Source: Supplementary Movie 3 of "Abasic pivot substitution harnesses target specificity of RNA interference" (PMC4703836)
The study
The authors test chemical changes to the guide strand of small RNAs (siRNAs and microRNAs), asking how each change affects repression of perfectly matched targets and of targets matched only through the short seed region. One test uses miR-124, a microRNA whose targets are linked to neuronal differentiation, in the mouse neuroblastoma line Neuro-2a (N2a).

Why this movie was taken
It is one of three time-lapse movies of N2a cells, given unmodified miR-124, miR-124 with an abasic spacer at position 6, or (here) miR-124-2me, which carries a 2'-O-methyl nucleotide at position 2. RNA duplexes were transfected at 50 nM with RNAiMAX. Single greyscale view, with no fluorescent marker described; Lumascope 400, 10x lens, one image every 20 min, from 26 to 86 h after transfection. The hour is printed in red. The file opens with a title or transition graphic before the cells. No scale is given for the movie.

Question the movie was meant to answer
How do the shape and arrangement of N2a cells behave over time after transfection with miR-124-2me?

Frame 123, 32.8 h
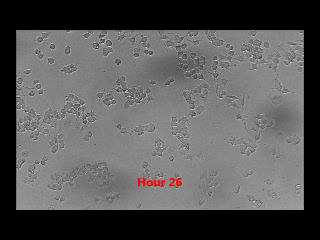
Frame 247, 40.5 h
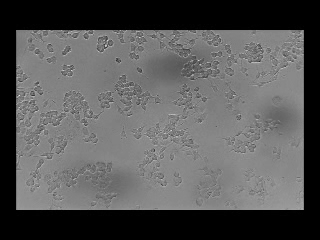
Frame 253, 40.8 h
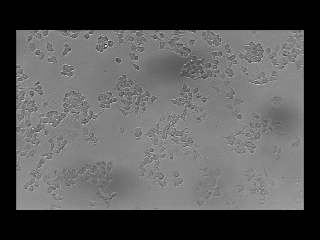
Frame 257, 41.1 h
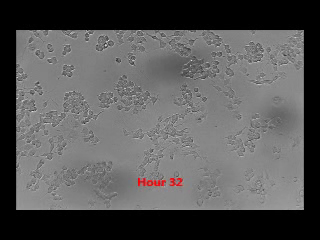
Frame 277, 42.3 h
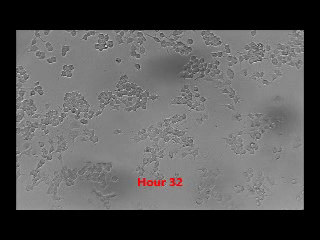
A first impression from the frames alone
A clump that barely enlarges for about 30 h is among the first groups to keep neurite-like processes. Seen: the clump changes from elongated to four-lobed and back but covers a similar area in sampled images from the first cell image to about 58 h, while neighbouring islands fill and merge. From about 60 to 65 h several fine processes radiate from its gap-facing side, and processes then persist there. Known: neuronal differentiation is usually coupled to leaving the cell cycle, and cells that stop dividing do not dilute a transfected guide. Inference: this clump may hold slow-cycling cells, perhaps with more retained guide, so growth arrest could come before outgrowth. The whole-field rise in cover would hide such a local link. Vertical stacking, cells leaving, or the clump's open surroundings could also explain it.

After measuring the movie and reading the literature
A small cell clump grows, then sprouts processes
One isolated clump of neuroblastoma cells given a modified miR-124 grew to about 1.6 times its first area by 54 hours, more slowly than the field as a whole, and kept fine processes from about 60 hours, close in time to other gaps and a few hours after at least one of them.

First, what could not be tested: the idea needs counted divisions, a cell-cycle or guide sensor, and many clumps. At about 5 pixels per cell and with no marker, none is available. The one indirect test, growth against processes across clumps, came out against it or empty.

The first reader saw a clump in an open gap stay the same size for 30 hours and then sprout early, and proposed slow-cycling cells with more retained guide.

The clump is real and can be followed until it touches a neighbour near 56 h. It does enlarge: 1.55-1.66 times by 54 h over four mask settings, with a flat spell at 38-42 h. Field cover rose 1.73-2.28 times, so it lags. Among 7 trackable clumps it was third slowest to 53 h, near three others at 1.33-1.55. Seven or eight rounded outlines are visible by 52-57 h, but divisions, losses and stacking cannot be told apart.

The processes are real. Line-like pixels round it were 0.5-3.5% up to 57 h and 8.5% at 60 h, then 13.5% at 66 h; they point several ways. Is it early? Over 18 settings of the onset rule, the centre-left gap was earlier in 18, the right gap in 15, the mid gap in 11 and the rest of its own gap in none. Some earlier processes belong to bipolar single cells. So it is among the early sites to within a few hours, not the first.

If slow growth led to sprouting, slow clumps should score higher. At 60-64 h rho was 0.14 here (n=7) and 0.12 with unmodified miR-124 (n=8); at 54-58 h here it was 0.93, the wrong way. The target itself scored second lowest of 7. Merging and dim cells blur these scores, so a weak link remains possible. The 6pi movie becomes near-confluent and cannot be used.

In favour of something local, the ring rises more abruptly than the field outside it. A mild sharpening of the image may help visibility, but a fixed speck faded over the same time.

The simplest account is ordinary miR-124-type differentiation in an isolated island; why it grew slowly is untested. The paper already reports neurosphere-like structures and differentiation with miR-124-2me. Aggregates, neurite-like outgrowths and G1 arrest with miR-124 are reported in human neuroblastoma lines. Only one clump's timing is left as new.

Side note: the times given with the stills count the title, so the reader's 58 h is about 54 h, and 'Hour 32' sits at about 36 h.

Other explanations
1. Slow-cycling, guide-retaining cells sprout first. Needs counted divisions, a guide sensor and many clumps; none can be had here. For: lag behind the field; flat spell at 38-42 h; miR-124 gives G1 arrest in some human lines. Against: area rises before sprouting; clump is second lowest of 7 in process score; growth-process rho in this movie 0.14 (to 53 h) and 0.07 (to 41 h) at 60-64 h, and 0.93 (p 0.003, faster growers scoring higher) at 54-58 h; in Movie 1 rho 0.12, -0.07 and -0.05. All n=7 or 8, with merging and dim cells in the scores, so this is weak evidence rather than disproof. About 7%.
2. Stacking or cell loss hides divisions. For: compact shape, changing outlines. Against: nothing measures height or loss. Possible contributor, about 30%; as the whole account about 8%.
3. Focus or contrast change reveals processes already there. For: cell-edge sharpness drifts from 15.0 to 17.0 between 26 and 66 h. Against: drift is gradual, a stationary speck faded from 31 to about 11 grey levels by 56-62 h instead of sharpening, and the processes change and persist. About 5%.
4. Open ground promotes sprouting. For: target had the largest open margin of 7 at 60-64 h. Against: open margin and process score were negatively related (rho -0.68 here, -0.50 in Movie 1), which dim cells in crowded places may cause. Undecided, about 5%.

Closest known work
Nearest: PMC4703836 (source, opened): same cells, treatment and movie; clusters and neurites. Left as new: only the growth and onset times of one clump.
PMC7714770 (opened, passages): miR-124-3p in human neuroblastoma; Kelly cells form aggregates with more neurite-like outgrowths, and G1 arrest in Kelly and SK-N-AS. Same pairing of arrest, aggregation and processes; different lines, population level, no order in single clumps.
PMC6282191 (opened, passages): N2a in retinoic acid and low serum; less division, more G0/G1, longer neurites. Same line, different inducer, population level.
PMC3828137 (opened, passages): mixed proliferating and differentiating fates in PC12 cultures; different cells, no clumps.
Not opened, seen in search only: PMC3579923 (live imaging of mixed PC12 populations), PMC7211274 (miR-124 delivered to neuroblastoma cells).

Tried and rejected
My first draft said the clump was not among the first to sprout; varying the onset rule showed that only the centre-left gap is earlier in all settings, so I narrowed it. First mask filled the view and was replaced. First ridge detector missed processes plainly seen at 62 h and its empty result was discarded. The oriented filter finds them but has a high baseline in crowded areas because dim cells leak in. Division counts abandoned at this resolution. Image-shift check returned zeros, dominated by fixed shading, and is not used.

